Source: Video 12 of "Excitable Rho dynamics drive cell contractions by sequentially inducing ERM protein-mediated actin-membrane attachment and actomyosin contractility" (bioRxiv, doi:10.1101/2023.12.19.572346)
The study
The authors film single, sparsely plated human endothelial cells (HT-HUVEC, hTERT-immortalised umbilical vein cells), whose edges protrude and retract at random, and ask how the small GTPase Rho and its effectors relate to these shape changes.

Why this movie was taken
It tests the effect of blocking ROCK, a Rho-activated kinase upstream of non-muscle myosin II. The cell stably expresses the RhoB sensor (a FRET probe of Rho activity, mainly at the plasma membrane) and mRuby3-MLC (myosin regulatory light chain: cytoplasmic when inactive, in distinct puncta when incorporated into myosin filaments). The ROCK inhibitor Y27632 (20 µM) is added at 5 min. Panels: left, sensor localization, grey, labelled "Membrane"; centre, Rho sensor FRET/CFP ratio, scaled 0.5 to 1.5, apparently blue (low) to yellow (high); right, MLC intensity in similar colours. One frame per minute; printed clock 0 to 64 min. Scale bar 20 µm.

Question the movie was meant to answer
After ROCK inhibitor is added, do Rho activity, myosin distribution and cell shape change, and if so how, when and where in the cell?

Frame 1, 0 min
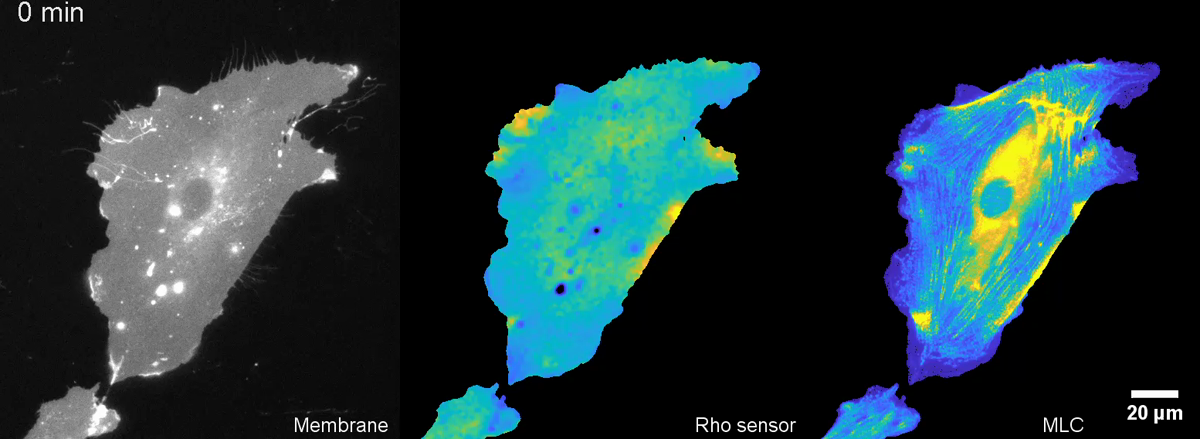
This endothelial cell sets its shape by balancing actin-driven protrusion at its edge against actomyosin contraction. Rho, when GTP-bound, activates ROCK, which is known to raise MLC phosphorylation both directly and by inhibiting myosin phosphatase. Phosphorylated myosin II assembles into filaments that pull on actin bundles anchored at adhesions. Y27632, due at 5 min, will cut this pathway below Rho, testing whether filaments and retraction depend on ROCK and whether Rho activity itself changes when its effector is blocked.

Before the drug, the cell is spread and under tension. MLC is built into long, roughly parallel stress fibres and into heavy bundles along the smooth, straight or gently curved edges, the form expected of a margin under tension. The strong MLC haze around the nucleus probably reflects unassembled myosin in the thickest cytoplasm. Rho activity is moderate across the body but high in patches at the margin: along the straight flank, where it coincides with a myosin bundle, and at a few lobes. Several thin outer lobes hold little MLC and have lower Rho activity, consistent with protrusions, though one frame cannot show their movement. Fine membrane threads beyond the edge are probably retraction fibres left by earlier withdrawal, or filopodia.

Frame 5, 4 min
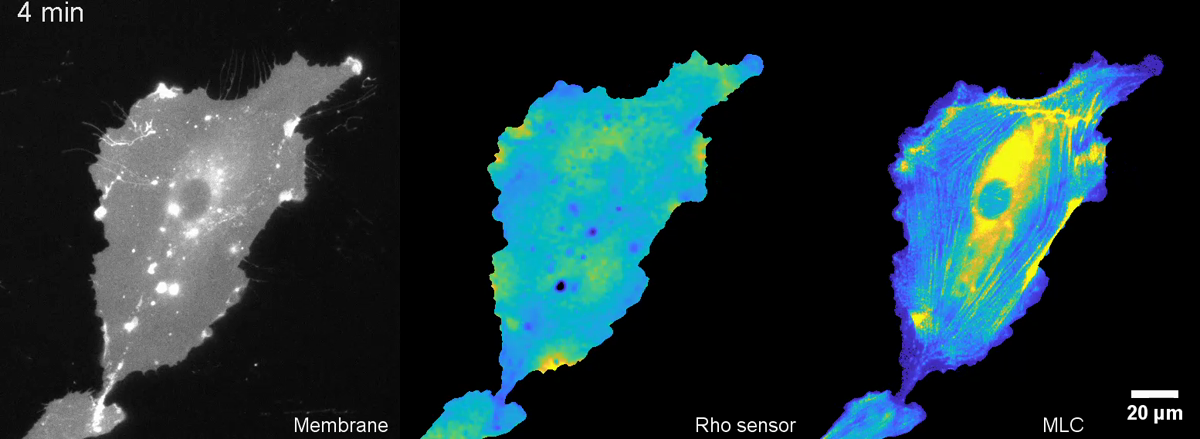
Still without drug, the cell is remodelling its edge through local contraction and protrusion, so this is the baseline for testing ROCK. The upper margin retracts into a concave arc while MLC gathers into a thick bundle along it, leaving fine membrane threads outside that are probably retraction fibres. Contractile myosin is the likely driver, although the sensor shows no strong Rho patch along the arc itself.

Elsewhere Rho and retraction do coincide. The pointed side lobe keeps high Rho at its tip as it pulls back and blunts, and a new Rho patch builds at the lower margin as that edge withdraws, leaving a thin, low-Rho tail reaching the neighbouring cell.

Along the straight flank, Rho activity fades within about 3 min and low-Rho, MLC-poor lobes push out beyond the myosin bundle. The bundle largely persists, so assembled myosin can outlast the local Rho signal. The internal stress fibres remain intact.

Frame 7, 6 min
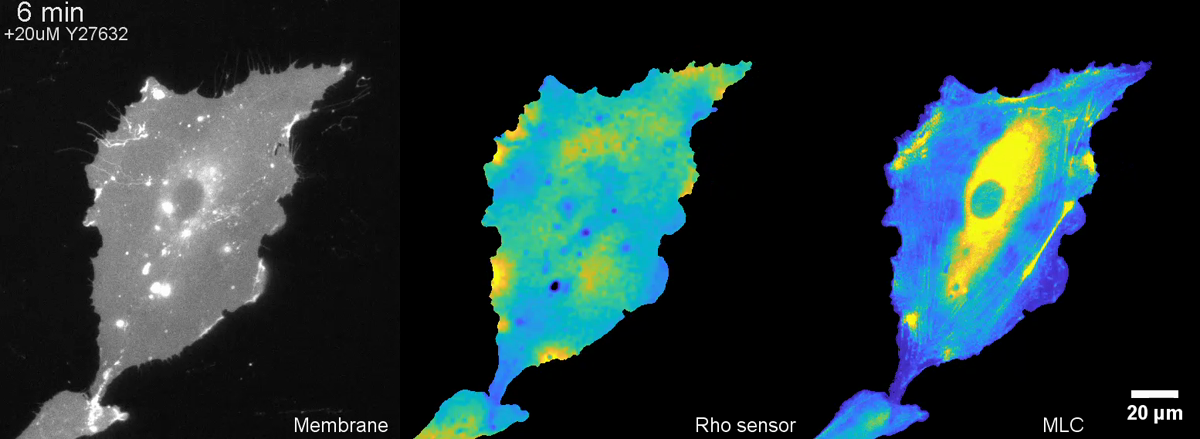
Blocking ROCK is already dismantling the cell's internal myosin filaments. By the 5 min frame the internal stress fibres have lost contrast, and by 6 min most have faded to a diffuse background while MLC haze around the nucleus strengthens, consistent with filaments releasing myosin. Without ROCK, myosin phosphatase probably strips MLC of phosphate faster than it is replaced. The edge differs: the arc bundle thins, but the straight-flank bundle persists, and at the upper margin on the opposite side dense MLC more than doubles in area between 4 and 6 min beside high Rho. Other MLC kinases, or a block still incomplete, could sustain assembly there.

Rho activity does not fall with internal myosin. It rises a little in the cell body and strongly at margin patches, nearing the top of the scale on the flank opposite the bundle, where MLC is still sparse, so Rho and myosin assembly are uncoupling there. The neighbour's Rho rises too. Lost negative feedback could explain this, but in the same study a cell given the MLCK inhibitor ML7 also shows a Rho jump in its first frame after addition, so the earliest rise may not be specific to ROCK.

Low-Rho, MLC-poor lobes surge up to 12 µm beyond the flank bundle between 4 and 6 min, greatly accelerating a protrusion that began before the drug.

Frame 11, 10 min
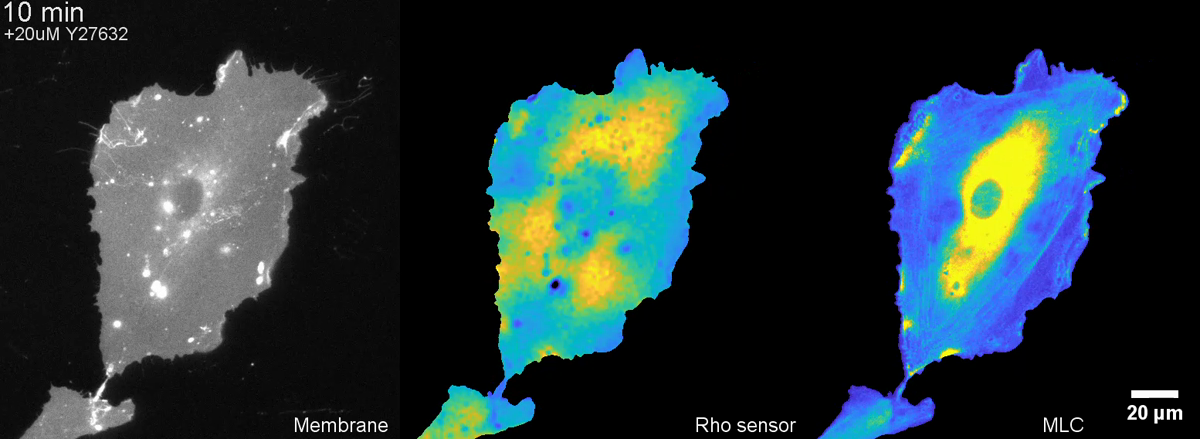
The cell is losing its remaining contractile myosin, and Rho activity is shifting from the margin to the cell body. The arc bundle is gone by about 8 min, and the straight-flank bundle thins steadily to a faint trace by 10 min, so it was slower to disassemble rather than ROCK-independent. The margin does not simply follow: the MLC cluster at the upper margin keeps growing until 7 to 8 min and only then shrinks, and small new clusters form from about 7 min on the opposite flank and the lower edge, where Rho is high. Some assembly therefore outlasts the loss of internal fibres at Rho-rich edges, perhaps through another MLC kinase or incomplete block.

The arc, formerly under tension, sends out a broad, low-Rho, MLC-poor lobe from about 7 min, as if lost tension had freed actin-driven protrusion. Beside it the pointed upper corner does the opposite: its tip pulls back by about 15 µm, mostly between 5 and 8 min, while its Rho climbs to a peak at 8 min with little MLC, and it then loses that Rho and becomes blunt. Residual myosin or stored tension could drive this. The tail toward the neighbour narrows to a thread.

Rho has built up progressively into three broad body patches without matching filaments, making fluctuation or a brief response to drug addition less likely and supporting lost negative feedback. Myosin is known to restrain Rho through GEF-H1 in other cells (PMC7710677), though a direct drug effect remains possible.

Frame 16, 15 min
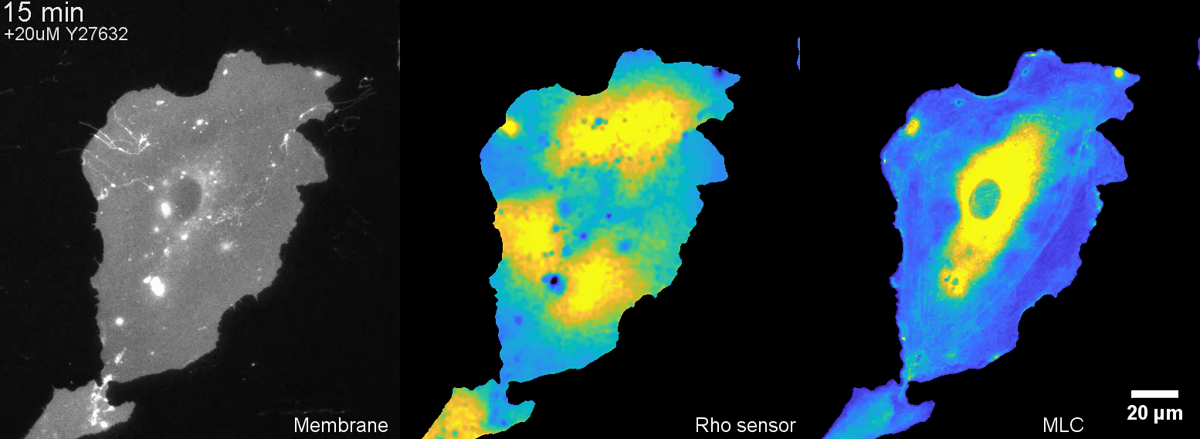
With little contractile myosin left, the cell spreads by protrusion while Rho activity keeps climbing in its body. The lower margin advances several micrometres toward the neighbour, its myosin clusters dispersing from about 12 min as it smooths outward. A low-Rho, MLC-poor flap widens from the side flank from 11 min, and the upper lobe broadens. This fits Rac- and Arp2/3-driven actin growth no longer opposed by contraction, though neither is reported here.

The three body patches of Rho intensify and widen, now reaching the top of the display scale, without new filaments. That sustained rise further favours lost feedback over fluctuation, but does not identify the mechanism.

One upper-margin site differs: its MLC cluster fades by 12 to 13 min, then returns as a compact spot by 15 min alongside strengthening Rho. Probably some myosin assembly there escapes the block, through incomplete inhibition or another MLC kinase, although local folding could also concentrate the MLC signal. The straight-flank bundle remains a faint trace.

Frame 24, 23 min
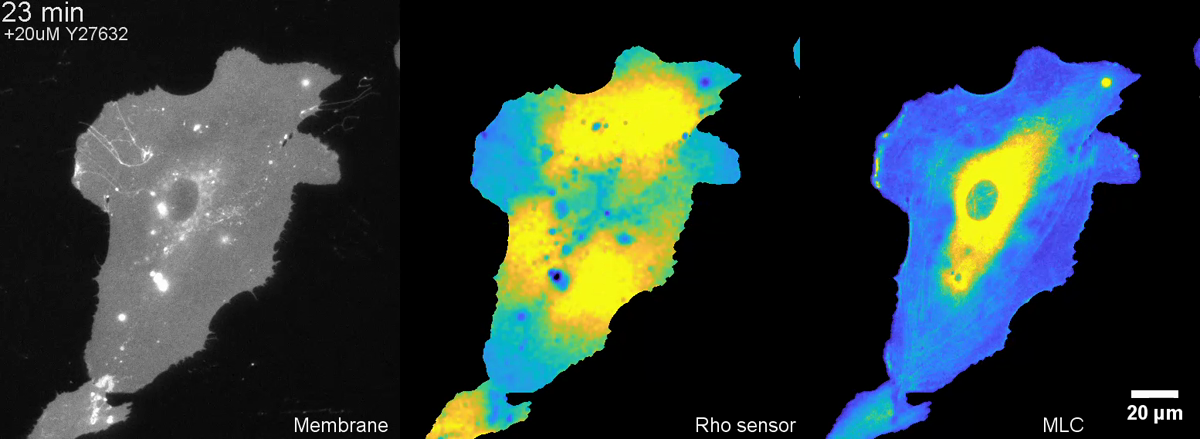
With ROCK still blocked, the cell has stopped gaining area by about 17 min, because advance on some sides is now matched by withdrawal on others. The upper side lobe and the flap each advance by 6 to 7 µm with low Rho, and the low-Rho lower end spreads toward the neighbour. Meanwhile the former straight flank below the flap, which had spread since the drug, draws back by up to 4 µm along most of its length beside a saturating Rho patch, and its lower part becomes concave. The flank opposite, between lobe and tail, also moves in by several micrometres, with high Rho and a thin MLC rim. Neither edge carries a heavy MLC bundle, so weak residual contraction, membrane tension or loss of actin support could cause this.

The three Rho patches widen and saturate the display without rebuilding stress fibres; only faint traces remain, so Rho and myosin assembly stay uncoupled. The exceptional upper-margin spot shrinks after 18 min, its Rho and MLC both gone by 22 min, so any escape from the block was brief. Flickering MLC streaks appear instead along the advancing side lobe and, until about 22 min, the lower margin. On the side lobe Rho is low and the membrane signal is also bright, so ruffling or folding is likelier than filament assembly.

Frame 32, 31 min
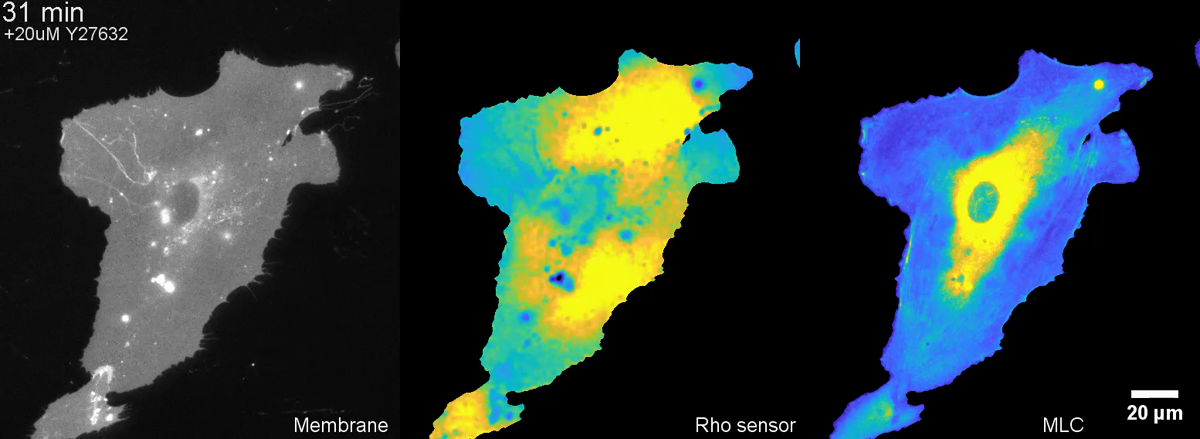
The cell is moving rather than growing: its area holds steady because the side lobe's advance is balanced by withdrawal of the former straight flank. That flank recedes by another 3 to 6 µm, becoming scalloped and leaving thin membrane threads, probably retraction fibres. The saturated lower Rho patch keeps about the same size and comes to border the receding edge, where Rho rises further, yet only a thin MLC rim lies along it. High Rho and withdrawal therefore go together here without visible rebuilding of a bundle.

A little myosin does assemble on the opposite flank. The thin MLC rim thickens from about 28 min into a short, dense line by 31 min, while that margin hardly moves, probably through incomplete inhibition or another MLC kinase. The neighbouring Rho patch meanwhile fades below saturation, so assembly there does not track peak Rho. The upper body patch stays saturated, and activity rises modestly in the side lobe and tail, so the high-Rho state persists but is not fixed.

The side lobe advances by 5 to 10 µm with sparse MLC, its edge streaks moving and fading as ruffles would. The upper corner extends several micrometres above the flap, leaving a small gap between them. The stress fibres remain only faint traces.

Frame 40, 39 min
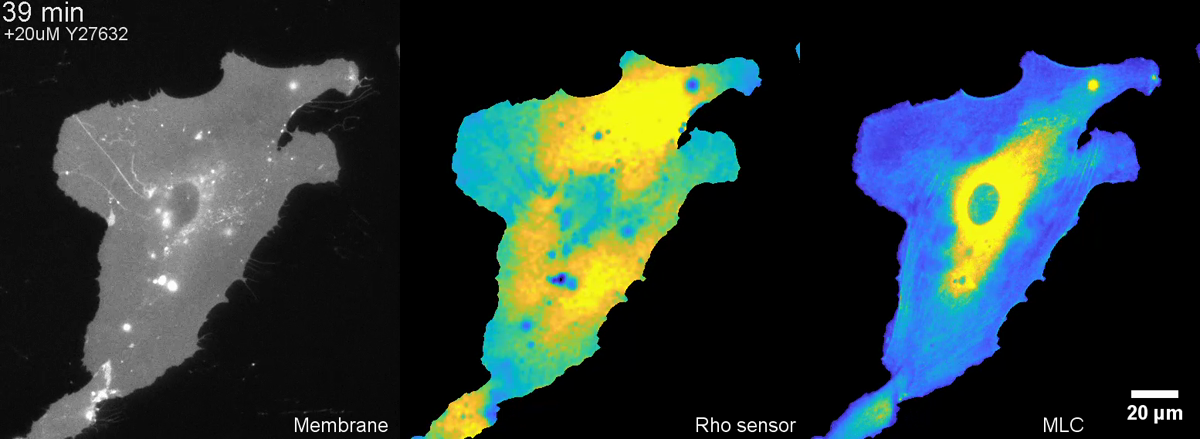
With ROCK still blocked, the cell is now losing area slowly as withdrawal outpaces advance. The former straight flank, already receding, pulls in faster from about 31 min, by up to 8 µm in its middle below the flap, and stays scalloped with threads outside, its points probably still held by adhesions. No heavy MLC bundle forms there, so residual tension, weak contraction or actin loss could explain it. The adjacent Rho patch is still broadly saturated until 34 min and then shrinks to about a quarter of that area, so the dimming follows rather than precedes the faster withdrawal. The upper patch stays saturated.

The short MLC line on the opposite flank disperses by about 36 min, as that edge bulges outward by about 4 µm and begins to return, so the rebuilding noted earlier was only brief. Faint MLC fibres near the flap base look slightly clearer, but nothing like the original stress fibres returns.

The upper corner lengthens by a few micrometres with low Rho, but the flap stalls. The small gap between them widens as the upper patch's edge draws in and its bridge thins. The side lobe gains only a few micrometres, and its ruffle-like edge streaks vanish by 38 min.

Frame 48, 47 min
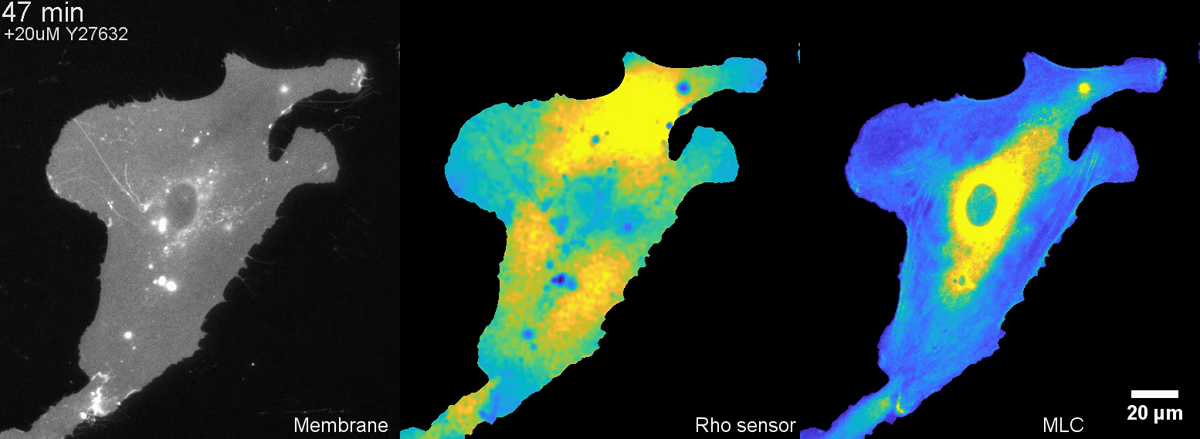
The cell is still reshaping without rebuilding its contractile bundles, as one part extends while another withdraws. The cleft between upper corner and flap opens clearly by about 42 min and then deepens, its inner edge moving in by about 5 µm in all and cutting into the margin of the saturated upper Rho patch. No heavy MLC rim forms there, so high Rho is accompanying withdrawal without visible myosin assembly. Weak contraction, membrane tension or loss of actin support could pull the edge in.

The scalloped lower flank, by contrast, almost stops: most of it moves by about 1 µm or less and only one scallop recedes by about 4 µm, while its neighbouring Rho patch dims until almost none of it is saturated. Withdrawal thus slows where Rho has fallen and continues where Rho is high, which fits a link between them that does not need heavy bundles, though two sites cannot prove it. The bulge on the opposite flank also retracts by about 3 µm. The side lobe advances by 3 to 4 µm with its lowest Rho at the leading edge.

Faint MLC fibres near the flap base and flank are slightly clearer, perhaps reflecting limited reassembly. The brief MLC streak at the tail junction overlaps bright membrane, so folding is likelier there.

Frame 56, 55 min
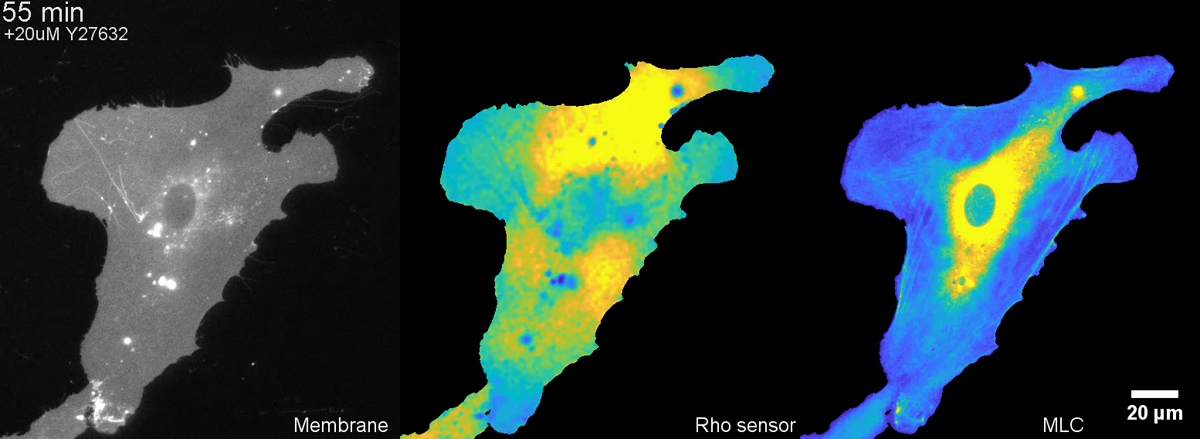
The cell is still protruding from low-Rho, MLC-poor edges 50 min after ROCK block, but withdrawal of high-Rho edges offsets the gain. Beside the tail junction, a blunt lobe pushes past the lower margin by roughly 8 µm, mostly after 52 min. Its base carries bright membrane with flickering MLC specks, which supports the earlier reading of folding or ruffling there rather than myosin assembly. The upper corner also gains a few micrometres.

A comparable area is lost along the upper margin. From about 52 min the point on that margin, bordering the saturated Rho patch, pulls back by several micrometres and leaves threads outside, the margin beside it recedes, and the cleft next to the flap widens, all without a heavy MLC rim. The scalloped flank hardly moves. Near that flank Rho brightens briefly around 54 min and slips back, so its earlier dimming has stopped rather than reversed, while the patch on the opposite side fades slightly. The upper patch stays saturated.

MLC fibres along the flank opposite the old bundle, and faintly at the flap and side-lobe bases, look slightly sharper. A little myosin is probably reassembling through residual ROCK activity or another MLC kinase, but nothing approaching the original stress fibres has returned despite high Rho.

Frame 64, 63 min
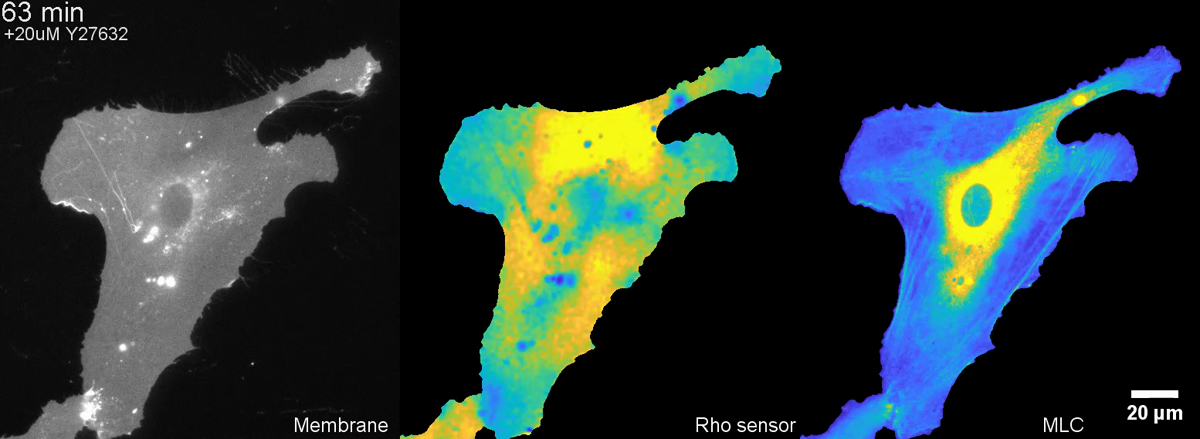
With ROCK still blocked, the cell withdraws a whole region of its upper margin without rebuilding its former contractile bundles. The point there, bordering the saturated Rho patch, has been receding since about 52 min and now goes faster, losing about 15 to 20 µm in total between 55 and 63 min at a fairly steady area per minute until 61 min. It leaves a smooth arc and thin threads outside, probably retraction fibres. No heavy MLC bundle precedes or lines it. Such sustained withdrawal over many minutes fits weak continuing contraction, membrane tension or retreat of the actin network better than a single elastic recoil, although release of separate adhesions may set the pace.

The withdrawal turns the upper corner into a narrow arm, whose low-Rho tip advances a few micrometres with bright membrane, probably ruffles. Rho in the arm's neck stays high at first, then falls by 62 to 63 min as it thins, while the body patch beside it stays saturated. Rho also strengthens along the flank opposite the old bundle. The low-Rho lobe beside the tail junction grows until about 59 min and then stalls.

MLC fibres near the flap and along both flanks are a little clearer, consistent with limited reassembly. Almost an hour after the drug, high Rho still has not restored dense stress fibres, which supports ROCK as the main link between them.

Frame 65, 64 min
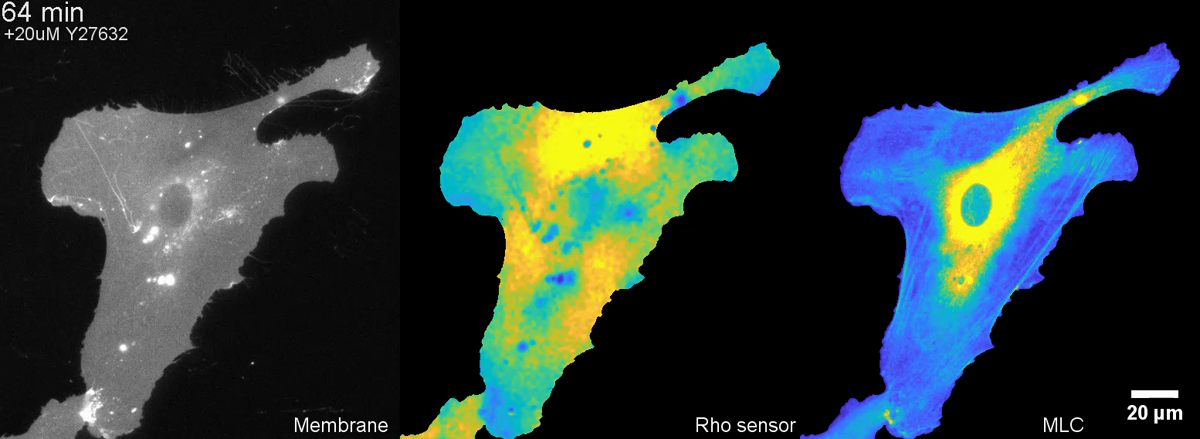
The cell barely changes in this last minute, so the ROCK-blocked state is holding: Rho remains high in the body, myosin is mostly unassembled, and the outline is lobed. The upper Rho patch stays saturated, and the arm's tip and side lobe stay lower. Rho in the outer arm dims slightly, continuing its recent fall, but one frame is within flicker. The bright membrane rim under the side lobe breaks into specks without a matching MLC bundle, as a transient ruffle or fold would.

Over the whole movie, inhibition removed most stress fibres and edge bundles within minutes while body Rho rose. Thin MLC fibres along the flanks are a partial, late recovery, probably through residual ROCK activity or another MLC kinase. Protrusion came mainly from low-Rho edges, yet retraction persisted without heavy bundles. Lost negative feedback onto Rho remains a plausible explanation, but this single cell, without a vehicle control, cannot prove it.

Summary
Endothelial cells balance actin-driven edge protrusion against myosin II contraction. Rho activates ROCK, which is known to keep MLC phosphorylated and myosin in filaments. Before the drug (0 to 4 min), the cell has MLC-rich stress fibres and edge bundles, with Rho high mainly in marginal patches, some over bundles or withdrawing edges. After Y27632 at 5 min, the internal fibres fade by 6 min and the densest edge bundle is only a trace by 10 min, as expected if phosphatase activity goes unopposed. MLC clusters at some high-Rho margins first grow, until 7 to 8 min, then disperse. Rho activity rises in three body patches, which begin to saturate the display at 11 to 12 min. Low-Rho, MLC-poor lobes surge out at once and the cell gains area until about 17 min, probably through actin growth freed from contraction. Area then holds and slowly falls, because edges also withdraw: the upper corner by 8 min, the former straight flank from about 15 to 39 min, a cleft from 31 min, and an upper point from 52 min, leaving a narrow arm. Some patches later dim, while thin MLC fibres partly return by 64 min, probably through residual ROCK activity or another MLC kinase.

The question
All three change. Myosin leaves stress fibres within about 1 to 2 min and the main edge bundles by about 10 min, while MLC haze strengthens around the nucleus (0 against 10 min). Rho activity rises rather than falls, at margins at 5 to 8 min and then mainly in the cell body, and stays high despite local dimming (10, 31, 64 min); the neighbouring cell's Rho rises too. The cell becomes lobed, then gains a narrow arm; low-Rho edges advance while others, mostly beside high Rho, withdraw without heavy bundles (31, 47, 64 min). The movie clearly shows what changed, when and where, but only partly answers why. In the study's ML7 movie Rho also jumps at drug addition but returns to baseline within about 20 min, so the sustained rise is more telling than the first minutes. Lost negative feedback is plausible, since myosin restrains Rho through GEF-H1 in other cells (PMC7710677), but without a vehicle control direct drug effects on Rho or the sensor cannot be excluded.

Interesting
First, Rho rises in separate body patches with a zone around the nucleus left near its starting level. Regional RhoGEF or RhoGAP activity could shape them; cell thickness or internal membranes could also bias the ratio. The pattern is clear, its cause uncertain. A binding-dead sensor and GEF or GAP imaging would test this.

Second, the former straight flank and later the upper point withdraw by many micrometres over several minutes beside saturated Rho, without a heavy bundle. Weak residual contraction or another Rho effector is my guess, with low confidence; membrane tension or actin loss could also do it. Imaging paxillin with traction forces, and adding blebbistatin or a formin inhibitor, would separate these. The low Rho of this cell's protrusions is not universal: in ROCK-inhibited fibroblasts RhoA stayed on during protrusion (PMC4766498).

Third, edge myosin outlasts internal myosin: the straight-flank bundle persists for several minutes, clusters at high-Rho margins grow before dispersing, and thin fibres later return near the flank. Dense cross-linking or another MLC kinase could protect it; the delay is visible, the mechanism speculative. Phospho-MLC staining over time, MLCK or MRCK inhibition and higher Y27632 doses would help distinguish these.

